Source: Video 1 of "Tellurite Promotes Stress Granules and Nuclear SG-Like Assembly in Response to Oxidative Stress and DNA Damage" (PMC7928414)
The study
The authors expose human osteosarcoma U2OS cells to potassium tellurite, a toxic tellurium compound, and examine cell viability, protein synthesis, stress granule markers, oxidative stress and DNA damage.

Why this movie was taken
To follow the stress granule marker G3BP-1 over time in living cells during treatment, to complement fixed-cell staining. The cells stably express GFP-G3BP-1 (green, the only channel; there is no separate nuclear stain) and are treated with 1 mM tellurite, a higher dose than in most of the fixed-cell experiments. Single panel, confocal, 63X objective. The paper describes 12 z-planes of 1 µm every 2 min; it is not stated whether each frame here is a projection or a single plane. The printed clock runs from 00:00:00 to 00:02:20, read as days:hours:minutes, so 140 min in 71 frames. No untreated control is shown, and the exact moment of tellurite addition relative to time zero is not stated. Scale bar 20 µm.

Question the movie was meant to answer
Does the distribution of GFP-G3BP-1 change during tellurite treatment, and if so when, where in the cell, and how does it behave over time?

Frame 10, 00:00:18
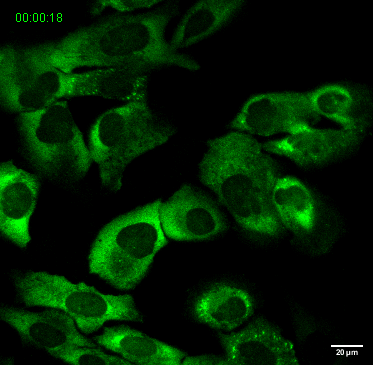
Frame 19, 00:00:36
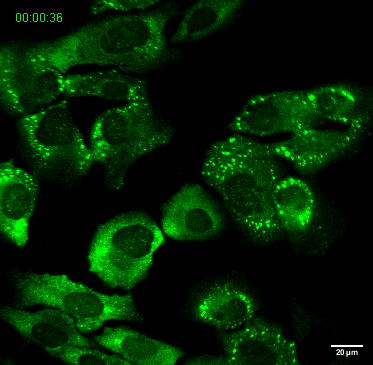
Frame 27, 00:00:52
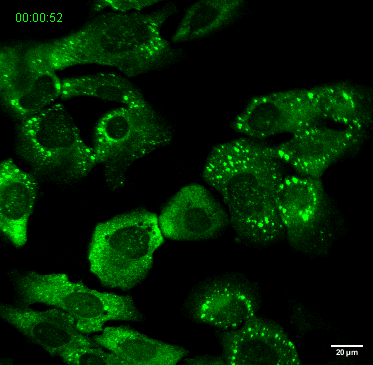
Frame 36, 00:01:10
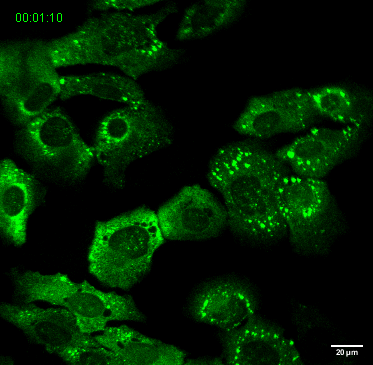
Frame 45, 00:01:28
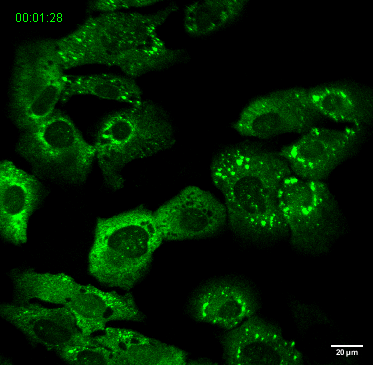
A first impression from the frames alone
Nuclei contract to smooth, round profiles without a matching contraction of the cell outline. Seen: the first cell's nucleus falls to about half its area, mostly within a few frames from 46 min, while its outer lobe and edge stay spread. The left-edge and flat cells follow from about 54 and 60 min, and the left-edge cell even shows a faint thin margin extending beyond its bright body as its nucleus shrinks. Known: nuclear volume depends on the balance of colloid osmotic pressure between nucleus and cytoplasm. Inference: whole-cell water loss or rounding fits poorly. A selective loss of nuclear osmotic content, failing nuclear import, or chromatin compaction would fit better. The background mentions DNA damage but not this step-like nuclear change in spread cells.

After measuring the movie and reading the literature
Poisoned cells' nuclei abruptly shrink, outlines stay put
In five well-traced human cells given tellurite, one nucleus after another loses about 40 to 60% of its visible area, mostly over 10 to 25 minutes, and in the four whose outline was measured the cell keeps nearly the same outline; flat images cannot tell whether the nucleus lost volume or became taller.

The observation is real for the cells that can be measured. Of 18 nuclei considered, five could be traced through the period, and all five hold a steady area and then drop to a lasting 0.36-0.63 of it, with midpoints from 50 to 92 min and widths of 10-24 min (overlays). Noise is 6-18 px against drops of about 300-550 px. R and L do the same by eye; F and T show no sharp step. A wider census failed, so no frequency is claimed.

The outline barely follows: in the four cells measured the footprint is 0.92-1.02 across the step while the nucleus is 0.43-0.61. A and M lose 3-8% of outline. Neighbours step at different times, so focus or medium strength is not a common cause. 'Round' holds for A and B only; H and M become less round.

Cause and mechanism are untested: there is no stack, actin, lamin or chromatin marker, import reporter or untreated movie. The first reader preferred loss of nuclear osmotic content, failing import or compaction, which takes smaller area as smaller volume. A flattened nucleus can lose half its profile by becoming twice as tall. In A, B, C and M nuclear GFP-G3BP-1 is not concentrated (0.94-1.09), which leans towards rounding; H, with a 1.3-fold rise in the median, and the mixed circularity and edge contrast lean away. Viability of about 30% at this dose by 3 h also makes early pyknosis plausible. I give relaxation or rounding 45% and true volume loss 40%; they can coexist.

The paper does not mention nuclear size in the passages read, but Fig 3C appears to show cell C with its nucleus smaller at 60-70 min. Its arrows mark perinuclear G3BP-1, offered as a hint of nuclear translocation. The band arises within 2 min of the nuclear step in A, C and M, but 4-8 min before it in H and B. It is brighter than farther cytoplasm in all five, so simple filling of vacated space is not enough. A link is seen; its direction is not.

Nuclear shrinkage without cell shrinkage under oxidative poisoning is known (PMC3660451). What is left is the tellurite case, stepwise and asynchronous in spread cells. Fixed nuclei at 0.6 mM do not look shrunken by eye, so dose, light or medium may matter. The existing 12-plane stacks would decide height against volume.

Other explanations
1. True nuclear volume loss (early pyknosis, compaction, loss of osmotic content or import), about 40%, overlapping with the above. For: large, fast, not reversed; the paper's own viability is about 30% at 1 mM and 3 h (Fig 1A, read by eye); cell N loses nuclear contrast at the last frame; H nuclear GFP rises 1.3 fold; ROS pyknosis without cell shrinkage is known. Against: a trapped protein should concentrate at least 1.6-2.3 fold in A, B, C, M and does not, though it may exchange and blur adds signal.
2. Focus drift or section through a nuclear cap, about 7% as whole cause. Against: neighbours step at different times and stay low for about 50-90 min. Not tested with a stack.
3. Whole-cell water loss or hyperosmotic medium, about 3%. Against: asynchrony, footprint. Cell height not measured.
4. Light or medium rather than tellurite as trigger: not excluded, no untreated movie. Fixed nuclei at 0.6 mM, 3 h do not look shrunken by eye, which speaks against a general tellurite effect at lower dose.

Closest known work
Nearest, PMC3660451 (opened by keyword): areca nut extract in serum-starved oral cells causes ROS-dependent nuclear shrinkage with ballooning cells, prevented by N-acetylcysteine. Same: oxidative toxic nuclear shrinkage without cell shrinkage. Differs: hours, ballooning and dye-permeable cells, another toxin. Left as new: tellurite, minute-scale asynchronous steps in single spread cells.
PMC10850064 (opened by keyword): latrunculin, ROCK inhibitor or detachment lowers nuclear volume with minor cytoplasmic change. Differs: no toxic metalloid.
PMC10576810 (opened by keyword): disrupted actin cap goes with spherical taller nuclei. Differs: oncogenic MET, steady state.
PMC4635527 (opened by keyword): ischemic chromatin compaction without significant nuclear volume change; speaks against compaction alone.
PMC4284736 (opened by keyword): photodynamic necrosis with pyknosis.
PMC9359995 (abstract only): chromatin compaction precedes nuclear shrinkage in neuronal apoptosis.

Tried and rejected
My first draft said the perinuclear band is cytoplasm simply filling the vacated space. The test went against that simple form: in 5 of 5 cells the vacated zone is brighter than the farther cytoplasm (A 137 vs 50, B 101 vs 55, C 169 vs 95, H 104 vs 55, M 169 vs 99), so there is real local enrichment or a large thickness difference, and in B and H the band leads the step by 8 and 4 min. Claim narrowed, probability lowered from 0.4 to 0.25.
A wider census with fresh seeds mostly failed on overlay (D, E, F, J, O, P, Q, T), so no frequency for the field is claimed. Granule score: no consistent loss at the step (down in H, unchanged or up in A, B, C). Nuclear foci counts fall in A, C, H, but less area is sampled. Last frame of H is a tracing failure. Searches found no direct match; limited.

